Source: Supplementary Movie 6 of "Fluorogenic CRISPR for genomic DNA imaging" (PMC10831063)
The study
The authors build a CRISPR label for DNA in living human cells (fCRISPR). dCas9 and a modified guide RNA hold a fluorescent protein that is otherwise degraded, so signal should come mainly from the labelled locus. They test it for imaging loci, their motion, telomeres, and DNA breaks.

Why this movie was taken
It belongs to the tests on double-strand breaks. U2OS cells stably express truncated 53BP1-Apple (red), a repair protein recruited to breaks. They were transfected with active Cas9 and a guide cutting PPP1R2 on chromosome 3, and with fCRISPR carrying YPet-tDeg (yellow), which marks a repetitive region about 36 kb from the cut site. One view shows a 3D reconstruction from z-stacks, in a grid box; the viewing angle differs between frames. Numbers 1 and 2 mark two chromosome 3 loci. Images every 0.5 h over 7 h; the clock is in hours, and its zero relative to transfection is not stated. Grid scale not given. Printed subtitles are the authors' interpretation.

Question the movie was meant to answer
How does the 53BP1 signal at each numbered locus change over time?

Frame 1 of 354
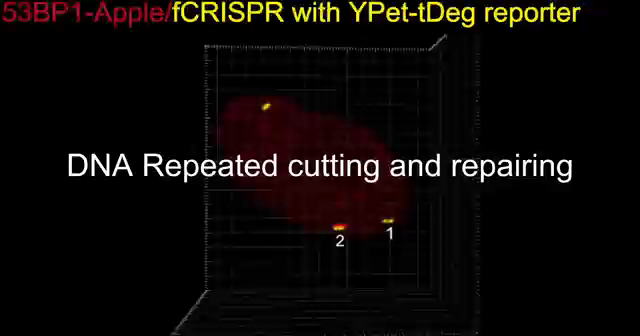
This U2OS nucleus carries several copies of a chromosome 3 region, each a potential target for Cas9, which cuts within PPP1R2. About 36 kb away, dCas9 and its guide hold YPet-tDeg on a repeat; unbound reporter is degraded, so each YPet spot should mark a copy whether or not it is broken. The truncated 53BP1-Apple reports the damage response. In other work, breaks trigger ATM signalling and histone ubiquitination over hundreds of kilobases, and 53BP1 reads those marks together with methylated H4, so its focus should reach the YPet-marked repeat. Accurate end joining restores the target and lets Cas9 cut again, whereas an indel usually ends the cycle. Following 53BP1 at each copy tests for such cycles, although a focus reports break-modified chromatin rather than the cut itself.

At this opening view, the copies are in different states. Locus 2 already has a concentrated 53BP1 focus overlapping and flanking its YPet spot, so it is probably broken or still under repair. Locus 1 and an unnumbered spot at the opposite end of the nucleus, probably a third copy in these aneuploid cells, show YPet without a clear focus: uncut, or already repaired. Most 53BP1 remains diffuse through the nucleoplasm, a pool available for recruitment.

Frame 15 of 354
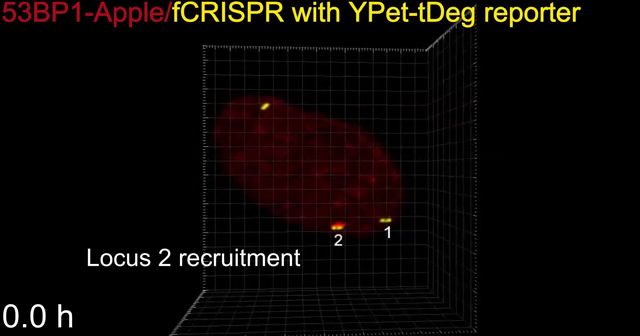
The repair state has not visibly changed: this is the 0.0 h time point, and the interval gives a clearer view of the starting condition rather than elapsed biology. Locus 2 already holds its 53BP1 focus against the YPet signal, so the "recruitment" in the subtitle happened before the first image, and this movie cannot time its onset. Locus 1 and the unnumbered copy still lack a focus, although all share one nucleus and presumably the same Cas9 supply. That fits cutting and repair running independently at each copy.

The nucleoplasmic 53BP1 now shows faint patches away from YPet, much weaker than the locus 2 focus. They may be uneven chromatin binding or minor unrelated damage.

YPet at loci 1 and 2 looks drawn out, almost double. The copies may be replicated, with paired sister chromatids. Both are stretched along the same axis, however, which slight movement of the nucleus between optical slices would also produce, and a stretched repeat array could look similar.

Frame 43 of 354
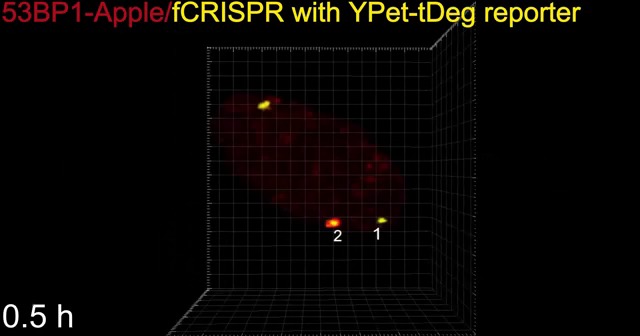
The break response at locus 2 persists and has spread: at 0.5 h its 53BP1 focus covers about a third more area than at 0.0 h and is centred on the YPet spot instead of mainly flanking it. The two signals also stayed together from the side at 0.0 h, so their association is not just overlap in projection. Continued 53BP1 binding to a growing domain of break-modified chromatin is the likely cause, with rotation of that domain explaining the new centring. One continuing repair or repeated cutting would look the same at half-hour sampling.

Locus 1 still has no focus, despite lying close by. Its drawn-out YPet now looks like one spot; sister chromatids may have moved together or turned, so the pairing remains uncertain. The unnumbered copy has a faint 53BP1 patch beside it, too weak to call recruitment.

Nucleoplasmic 53BP1 looks dimmer, at little more than half its 0.0 h level. One focus is unlikely to drain the pool, so bleaching or display scaling is more probable. The unnumbered copy's YPet also looks much larger, so display scaling may have changed and the focus's growth should be read cautiously.

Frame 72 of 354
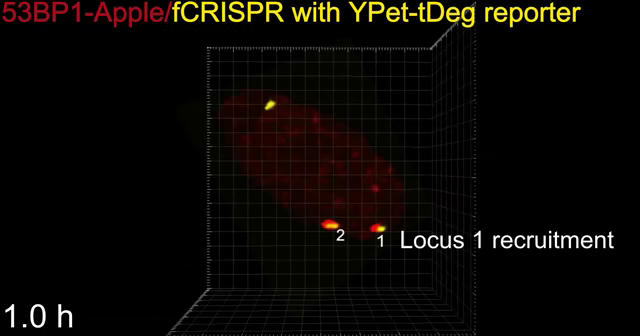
Locus 1 has now mounted its own break response: between 0.5 and 1.0 h a strong 53BP1 focus appeared against its YPet spot. At 0.5 h none was visible there even from the side, so this is an onset bracketed to about half an hour. Cas9 probably cut this copy in or shortly before that window, since in other work 53BP1 gathers within minutes. Locus 2 was already engaged, which supports copies being cut independently.

At locus 1, 53BP1 lies mostly to one side of YPet, and at locus 2 the signals are again offset. The modified domain can extend well beyond the repeat, mainly across the cut side or one sister chromatid, so full overlap is not expected.

The unnumbered copy still has no focus. A small, weaker 53BP1 focus has also formed in the nucleus interior with no YPet beside it, so it probably marks unrelated damage or an off-target cut.

Nucleoplasmic 53BP1 recovers only slightly and stays below its 0.0 h level. A YPet haze newly visible outside the nucleus suggests that display scaling differs between time points, so brightness alone is a weak guide here.

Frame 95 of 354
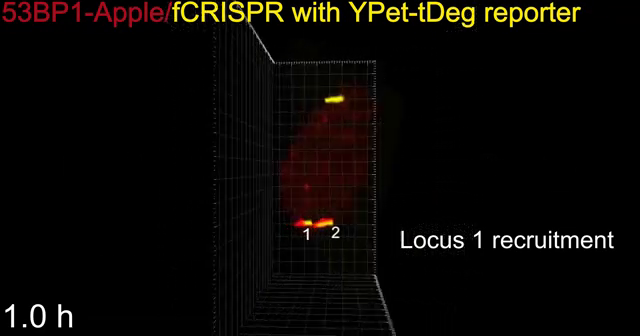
Locus 1's new repair focus holds up in three dimensions: this is still 1.0 h, so the turn adds evidence about position but no elapsed biology. From the side, 53BP1 still abuts and partly overlaps YPet at both numbered copies, which supports recruitment to this chromatin rather than a chance alignment at different depths. The unnumbered copy remains free of a 53BP1 focus from every angle, so two copies of this region are responding while a probable third is uncut, repaired, or too early in its response to show.

The 53BP1 is displaced from YPet in the same direction at both loci. Two independent repair domains need not share an orientation, so I gave the cut-side or sister-chromatid explanation too much weight; channel misalignment may contribute. All three YPet spots also stretch along the depth axis, probably from limited axial resolution, so side views say little about sister chromatids.

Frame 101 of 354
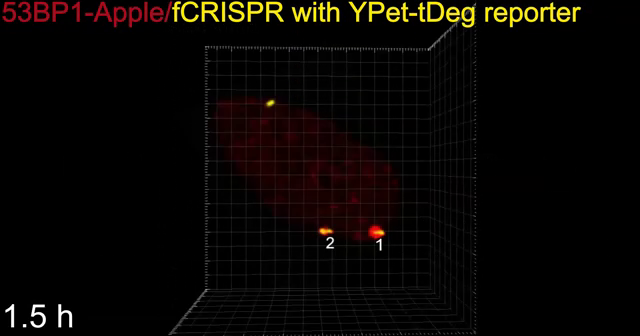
The two numbered copies are now moving in opposite directions. By 1.5 h locus 1 has a large, round 53BP1 focus, about twice its 1.0 h area and extending well beyond its YPet spot, whereas 53BP1 at locus 2 has become dimmer and lost at least a third of its area, now largely overlapping YPet. At locus 1 the modified chromatin domain is probably still expanding or filling with reader protein while the break stays open. At locus 2 the response is probably declining, with histone marks being removed and 53BP1 released, although the remaining signal means it is not over. The nucleus is seen from nearly the same angle as at the start of 1.0 h and both copies share that view, so their contrast is real. Because they also share one nucleoplasmic pool, a general loss of 53BP1 cannot explain locus 2.

The unnumbered copy still has no focus. The 53BP1 offset now differs between loci, so channel misalignment alone, which I raised earlier, is less likely to explain it.

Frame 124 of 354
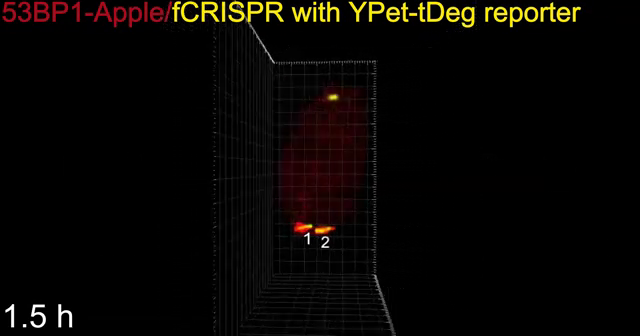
Both copies remain engaged in the break response at this single 1.5 h time point; the turn adds depth information but no elapsed biology. At locus 1, 53BP1 stays attached to one end of the YPet signal while extending past it, as expected if the modified chromatin domain includes the repeat but reaches well beyond it. At locus 2, 53BP1 overlaps most of the YPet streak, with a tail at the opposite end. These opposing offsets further weaken a uniform channel shift as the explanation. From the side locus 2's focus is dimmer than at 1.0 h but covers a similar area, so its marked domain is probably losing 53BP1 along its length more than retracting, and the decline is only partial.

The unnumbered copy remains free of a focus at every angle. All three copies lie near the rim of this flattened nucleus, so peripheral position alone cannot explain their different states; the chance timing of cutting and repair at each copy probably matters more.

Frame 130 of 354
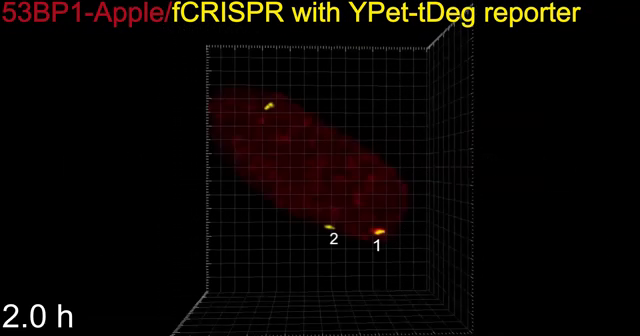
Locus 2 has now lost its break response: between 1.5 and 2.0 h its 53BP1 focus disappeared, leaving YPet alone, which completes the decline seen at 1.5 h. Ending the response probably involved loss of the histone ubiquitin marks and release of 53BP1. Locus 1 keeps a focus in the same nucleus and nucleoplasmic 53BP1 is back to its 0.0 h brightness, so neither bleaching nor pool exhaustion explains the loss. The locus 2 focus was present at every time point from 0.0 to 1.5 h, although repeated cutting could have sustained it.

Persistent YPet shows the repeat is retained, but it lies too far from the cut to prove rejoining or reveal an indel. BRCA1-linked displacement of 53BP1 during resection is another possibility. A returning focus would suggest that the target remained cuttable.

Locus 1 has passed its peak: in a matched view its focus has fallen to about half its 1.5 h area and lost most of its bright core, so 53BP1 is being released there too, although the response continues. The unnumbered copy remains without a focus.

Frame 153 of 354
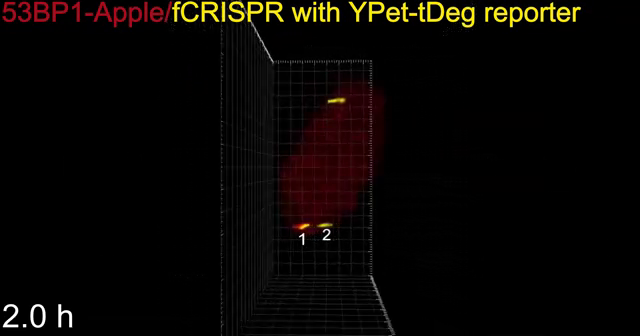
The repair state is unchanged, since this is still 2.0 h, but the turn shows that locus 2's loss of 53BP1 is genuine. No focus emerges beside or behind its YPet spot from any angle, so the response marks there have fallen to the point where bound 53BP1 no longer stands out from the nucleoplasm. A weak remnant below the display threshold could persist, and the absence still does not prove the DNA ends were rejoined correctly.

Locus 1 remains engaged: from the side, 53BP1 overlaps YPet and extends past one end. Its focus is about 40% smaller than in the matching side view at 1.5 h, so its decline holds in depth and is not an effect of looking along the focus. The two copies line up when the nucleus is edge-on and then separate again, with 53BP1 following locus 1 alone, so the response is confined to one copy despite its neighbour being close.

The unnumbered copy again shows no focus from any angle.

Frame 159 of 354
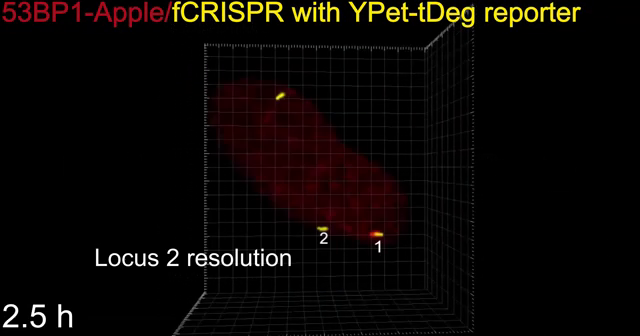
Locus 2 remains free of a detectable break response at 2.5 h, now for a second consecutive time point, so its release of 53BP1 was not a momentary dip. The subtitle's "resolution" dates from the 1.5 to 2.0 h window, and this time point confirms that it has held. Either an indel has destroyed the Cas9 target or the site was restored and has not visibly been cut again; half an hour is too short to separate these. YPet sits at the dim nuclear rim, but this copy assembled a bright focus earlier, so its location does not prevent 53BP1 binding.

Locus 1 is still engaged, with 53BP1 overlapping YPet and extending past one end. Its focus has been present at every time point from 1.0 to 2.5 h, implying slow repair or repeated cutting. It is about the same size as at 2.0 h in a matching view, so the fall after 1.5 h has paused; a break that is slow to close or renewed cutting could hold it there. The unnumbered copy still lacks a focus.

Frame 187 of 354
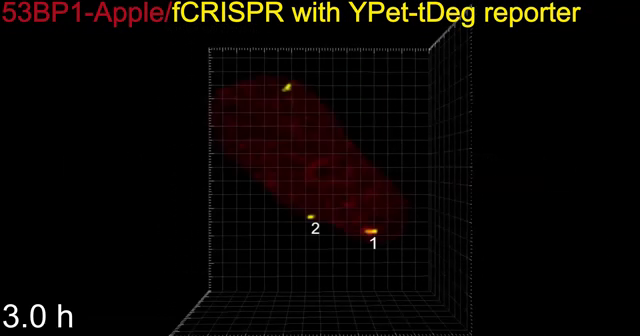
Both numbered copies hold their repair states from 2.5 to 3.0 h: locus 1 is still marked as damaged, while locus 2 remains free of detectable 53BP1. The side views at 2.5 h rule out a hidden focus at locus 2 and show 53BP1 at locus 1 overlapping YPet and extending past one end.

Locus 1 has now carried a focus at five consecutive time points, spanning at least 2 h. That exceeds the 1.5 h observed at locus 2, but locus 2's onset preceded imaging, so this does not show that locus 1 repairs more slowly. Its 53BP1 now overlaps YPet more and covers a similar area to 2.5 h, but is dimmer at its core. Slow release of 53BP1 from a domain that is not yet retracting would fit this, with reorientation of the chromatin also possible.

The unnumbered copy still has no focus. Its YPet looks uneven, perhaps two-lobed, which could mean replicated sisters or movement between optical slices. Faint nucleoplasmic 53BP1 outlines a rounded dark area, possibly a nucleolus, away from all YPet spots and unlikely to be a Cas9 break.

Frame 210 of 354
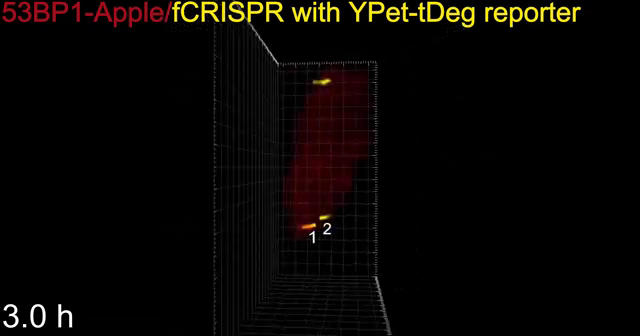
Neither numbered copy changes its repair state, since this is still 3.0 h and the turn adds only depth. Locus 1 keeps its break response: from the side, 53BP1 overlaps much of the YPet signal and is strongest toward one end. It now reaches only slightly past the repeat, whereas at 1.5 h it spread well beyond it, and its focus is about half that size in matching side views. Most of that fall came between 1.5 and 2.0 h, so the marked domain shrank early and has since persisted at a lower level. Bound 53BP1 shows that the response has not ended. Locus 2 stays free of a focus even where the two copies nearly line up, so its neighbour's persistent damage response has not visibly spread to it.

The unnumbered copy also lacks 53BP1. Its YPet forms a kinked streak in depth. Two nearby sources, such as sister chromatids, would give this, but so would a single spot that moved between optical slices, or a stretched array.

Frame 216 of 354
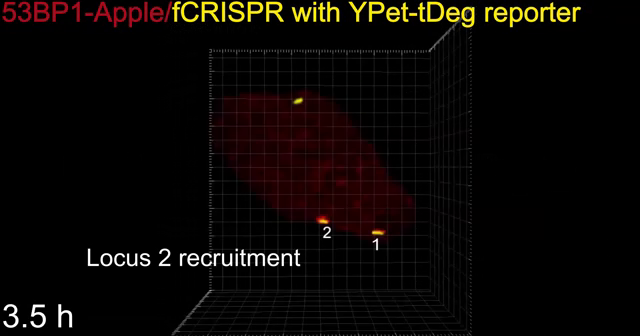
Locus 2 has mounted a second break response: between 3.0 and 3.5 h a 53BP1 focus returned, overlapping and flanking its YPet spot. At 2.0, 2.5 and 3.0 h this copy had no detectable focus, even from the side, so this is a new accumulation rather than one hidden by the viewing angle. The simplest reading is that the first repair restored the target and Cas9 cut it again, which weakens the idea that an indel had destroyed the site. If the copy is replicated, though, Cas9 may have cut the other sister chromatid for the first time. Reopening of a poorly repaired end, or 53BP1 rebinding to a break that never closed, is also possible.

Locus 1 is moving the other way, with 53BP1 reduced to a narrow signal on and beside YPet, so its response is probably winding down after at least 2.5 h. These opposite changes again argue for independent control at each copy. The unnumbered copy still lacks a focus.

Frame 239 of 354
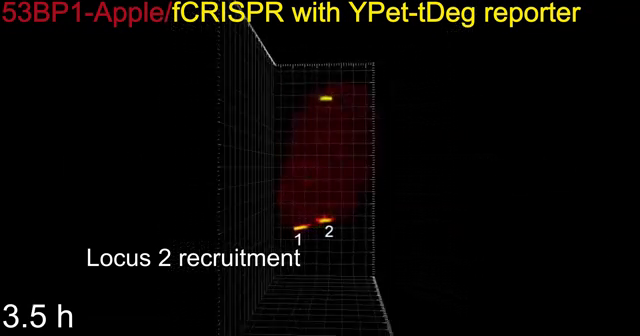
Locus 2's second break response holds up in three dimensions; this is still 3.5 h, so the turn adds depth but no elapsed biology. From the side, 53BP1 lies along locus 2's YPet and reaches past both ends, as expected if the re-marked chromatin domain surrounds the repeat. Axial blur lengthens both signals, but locus 1 shows much less overhang in the same views, so blur alone does not explain it.

Locus 1 is still engaged, because 53BP1 remains on its YPet at every angle, including after the copies line up edge-on and separate. Its signal barely extends past the repeat, which supports a shrinking domain, probably as marks are removed and 53BP1 is released.

The unnumbered copy again lacks 53BP1. Its YPet is now one straight streak from the side, unlike the kink at 3.0 h, so that shape was not a stable feature and says little about sister chromatids.

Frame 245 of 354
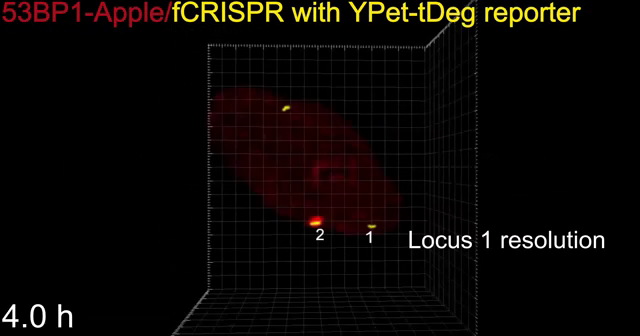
Locus 1 has now ended its break response: between 3.5 and 4.0 h its 53BP1 focus disappeared, leaving only YPet on the repeat. The release was stepwise: the focus fell to about half its peak area by 2.0 h, held there to 3.0 h, halved again by 3.5 h, and is now undetectable. Break marks were therefore probably lost over about 2 h rather than all at once. It is the first episode seen from onset to loss, lasting about 2.5 to 3.5 h, either one slow repair or several unseen rounds of cutting. A side view is still needed to exclude a hidden remnant, and YPet cannot show whether the ends rejoined accurately.

Locus 2 sustains its second response, with a strong focus overlapping YPet and extending toward the nuclear interior. At the nuclear rim, its marked chromatin may have little room to spread outward. The numbered copies have thus exchanged states since 2.0 to 3.0 h, which neither bleaching nor a nucleus-wide change in 53BP1 can explain. The unnumbered copy still has no focus.

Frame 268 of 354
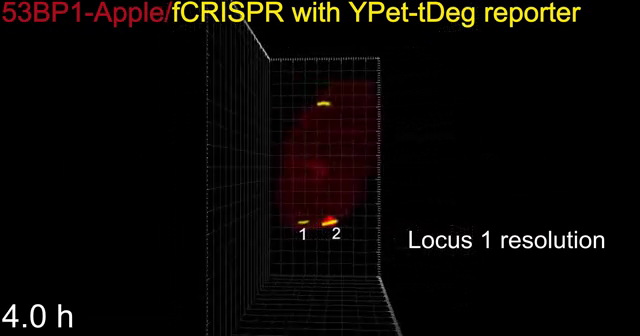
Locus 1 has ended its break response at 4.0 h: the turn supplies the side view I wanted, and no 53BP1 focus appears on or behind its YPet from any angle. When the copies line up edge-on and then separate, 53BP1 stays with locus 2 alone. Bound 53BP1 at locus 1 has therefore fallen to nucleoplasmic level, although this shows that break marks were lost, not that the ends rejoined accurately.

Locus 2 remains engaged. Its 53BP1 bulges from the interior side of the YPet streak and reaches less clearly past both ends than at 3.5 h, so the marked domain has probably been remodelled. I read that inward offset as crowding at the nuclear rim too readily: this rotation cannot test it, and locus 1 no longer offers a focus to check channel alignment against.

The unnumbered copy still shows no focus, so it has no detectable response in this nucleus.

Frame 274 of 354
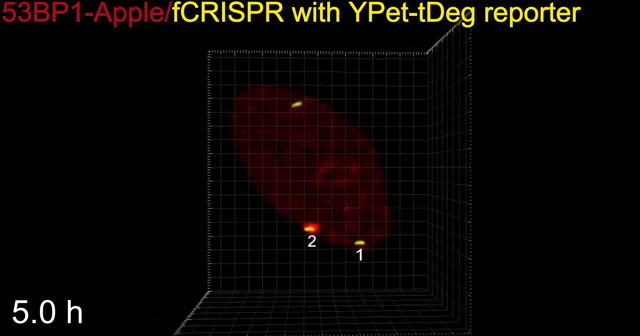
Locus 2 is still carrying its second break response at 5.0 h, with a strong 53BP1 focus surrounding its YPet spot and reaching past both ends. The clock jumps from 4.0 h, so this step spans an hour, and a brief loss and return at 4.5 h would have been missed. If the focus was continuous, this episode has lasted at least 1.5 h, comparable to the first observed one, and could reflect one slow repair or renewed cutting. 53BP1 on both flanks further weakens my idea that the nuclear rim confines the marked domain to the interior side, although the viewing angle has changed.

Locus 1 again shows YPet without a focus, so its response has probably stayed off. That does not yet imply an indel: locus 2 was also quiet from 2.0 to 3.0 h before 53BP1 returned. The unnumbered copy remains without a focus, while weak 53BP1 patches and a ring, possibly around a nucleolus, lie away from every YPet spot.

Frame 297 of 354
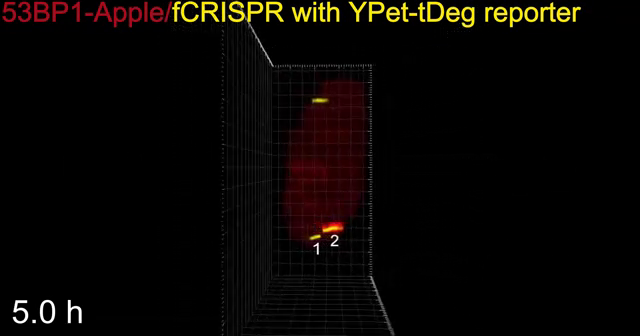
Locus 1 has stayed out of the break response at 5.0 h. This is still the same time point, but the turn shows YPet without a 53BP1 focus even as the two copies line up edge-on and separate again. Its quiet state, also seen at 4.0 h, could mean an indel has blocked further cutting, or that an intact target has not been visibly recut; 4.5 h was not shown.

Locus 2 keeps a strong focus along its whole YPet streak, so its second response is firmly on this chromatin. 53BP1 lies mostly on the interior side at every angle, so my "both flanks" reading overstated its symmetry. This turn cannot separate a lopsided marked domain from a channel shift parallel to the rotation axis.

Locus 1's YPet is shorter in depth than the other two. It may hold less reporter, so less of its axial blur shows, or a more compact repeat. The unnumbered copy still lacks a focus.

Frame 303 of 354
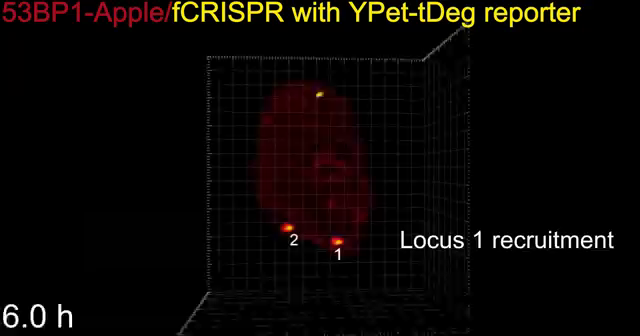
Locus 1 has mounted a second break response: a 53BP1 focus as large as at its 1.5 h peak now surrounds its YPet spot at 6.0 h, after none was visible there from any angle at 4.0 or 5.0 h. The clock skips 5.5 h, so onset is bracketed only to an hour. The simplest reading is that the first repair restored the target and Cas9 recut it, which weakens my suggestion that an indel had blocked cutting. A first cut on a replicated sister, or a reopened repair, remains possible.

Locus 2 still holds its focus, but with about a quarter less area than at 5.0 h, so its second response is probably past its peak. If uninterrupted, that response has lasted at least 2.5 h, longer than the part of its first that was imaged. The nucleus has also turned by about 30 degrees and become rounder, so sizes are compared less exactly here than before.

Both numbered copies have now regained 53BP1 after losing it, while the unnumbered copy has shown no focus at any sampled time. It may have acquired an indel before imaging, carry a variant target, or simply have escaped cutting.

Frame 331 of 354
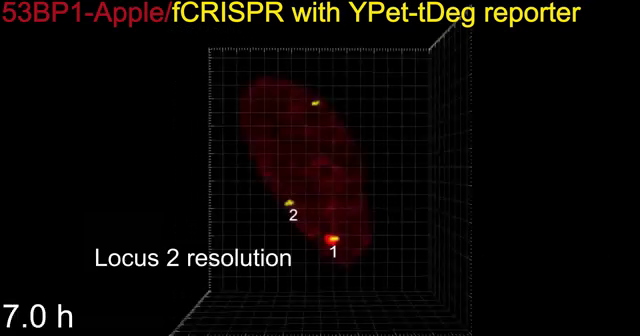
Locus 2 has ended its second break response: its strong 53BP1 focus at 6.0 h is gone by 7.0 h, leaving only YPet. No 6.5 h image is shown, so the loss is timed only to an hour, and a side view is still needed to exclude a hidden remnant. This is locus 2's first episode bracketed at both ends. If uninterrupted, it lasted about 2.5 to 4 h, similar to locus 1's first at 2.5 to 3.5 h, and could again be one slow repair or repeated cutting. Whether Cas9 can still cut this copy is unknown, because its earlier quiet period was followed by a return.

Locus 1 sustains its second response, which the 6.0 h side views confirmed at its YPet, and its focus is somewhat larger than at 6.0 h. Bleaching or pool exhaustion therefore cannot explain locus 2's loss. At both loci 53BP1 was offset similarly in those views, so a channel shift may contribute to the offsets.

The nucleus looks narrower and more tilted, probably from cell movement or reshaping, with no clear link to repair. The unnumbered copy still lacks a focus.

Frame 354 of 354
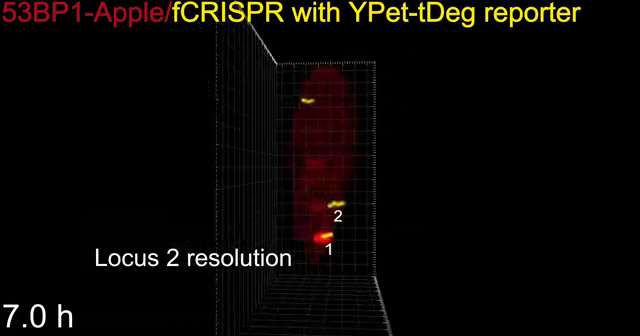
Locus 2's second break response has ended: this is still 7.0 h, but the turn supplies the missing side view, and no 53BP1 focus stays with its YPet at any angle. A weak nucleoplasmic patch passes behind it when the nucleus is edge-on, then separates as the nucleus turns, so it belongs to other chromatin. Accurate rejoining remains unproven. Locus 1 stays engaged, with a strong 53BP1 focus overlapping its YPet and extending past one end even edge-on. Its second episode, at least 1 h long if continuous, is unfinished when the movie stops.

Over the series, locus 1 was quiet, engaged, quiet, then engaged again, while locus 2 was engaged, quiet, engaged, then quiet. Neither stayed in step with the other, supporting independent cutting and repair at each copy. Repeated Cas9 cutting after accurate repair is the simplest explanation; in other work, 53BP1 remaining at a Cas9 target for 48 h was also put down to repeated cleavage (PMC12664897). Sequential cuts on sister chromatids or reopened repairs could give the same pattern; sequencing the target would show whether indels formed. The unnumbered copy never showed a focus at any sampled time.

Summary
Cas9 cuts PPP1R2 while dCas9 holds YPet-tDeg on a repeat about 36 kb away, so YPet marks each copy whether broken or intact. 53BP1-Apple gathers on break-modified chromatin and reports the damage response rather than the cut itself. In this nucleus, locus 2 was already engaged at 0.0 h, lost its focus between 1.5 and 2.0 h, regained one between 3.0 and 3.5 h, and lost it again between 6.0 and 7.0 h. Locus 1 gained a focus between 0.5 and 1.0 h, lost it between 3.5 and 4.0 h, and regained it between 5.0 and 6.0 h, keeping it at 7.0 h. All three losses followed a visible decline. Both copies draw on one 53BP1 pool, so their opposite changes imply local control. YPet persisted throughout, so the repeat was retained. Recutting after accurate repair is the simplest explanation, and precise repair of Cas9 breaks is well documented in other systems, up to 70% of repair events in tomato cells (PMC11178868). First cuts on sister chromatids or reopened repairs could look the same.

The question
At locus 1, 53BP1 was absent at 0.0 and 0.5 h, present from 1.0 to 3.5 h, absent at 4.0 and 5.0 h, and present at 6.0 and 7.0 h. Its first focus reached about half its peak area at 1.0 h, peaked at 1.5 h, held near half from 2.0 to 3.0 h, fell to a quarter at 3.5 h, then vanished. At locus 2 it was present from 0.0 to 1.5 h, largest at 1.0 h; absent from 2.0 to 3.0 h; present from 3.5 to 6.0 h, largest at 5.0 h; and absent at 7.0 h. The movie answers this clearly for presence or absence at the times shown (key frames 1, 72, 130, 216, 245, 303 and 331; side views 153, 268 and 354). It answers only partly for exact timing and amount, because 4.5, 5.5 and 6.5 h are missing, the brightest foci are saturated, and display scaling varies between time points. It does not prove repeated cutting.

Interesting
1. The unnumbered YPet-marked copy never showed a 53BP1 focus at a sampled time. It may carry an indel or variant target, lie in less accessible chromatin, or have escaped cutting. The absence is fairly certain; the cause is unknown. In Supplementary Movies 5 and 7 some copies likewise showed no focus in the frames sampled, so escaping a visible response is not peculiar to this nucleus. Allele-resolved sequencing of clones and following such copies in many nuclei would help.

2. Foci shrank before they disappeared: locus 1's first over about 2 h, and both of locus 2's by a quarter to a third in the time point before loss. This suggests gradual removal of break marks, and locus 1's plateau could be slow closure or renewed cutting. Confidence is moderate, because matching front and side views agree for locus 1's first decline but display scaling varies. Measuring focus volume in the raw stacks, with γH2AX or ubiquitin-mark staining, would test it.

3. YPet sometimes looked drawn out or double, at loci 1 and 2 at 0.0 h and at the unnumbered copy at 3.0 h. Paired sisters would let two single cuts mimic recutting. Confidence is low: loci 1 and 2 were stretched along the same axis, as movement between optical slices would do, and a stretched repeat could look similar. A cell-cycle reporter, or repeating the experiment in G1-arrested cells, would separate these: foci returning in G1 would favour recutting or reopening.

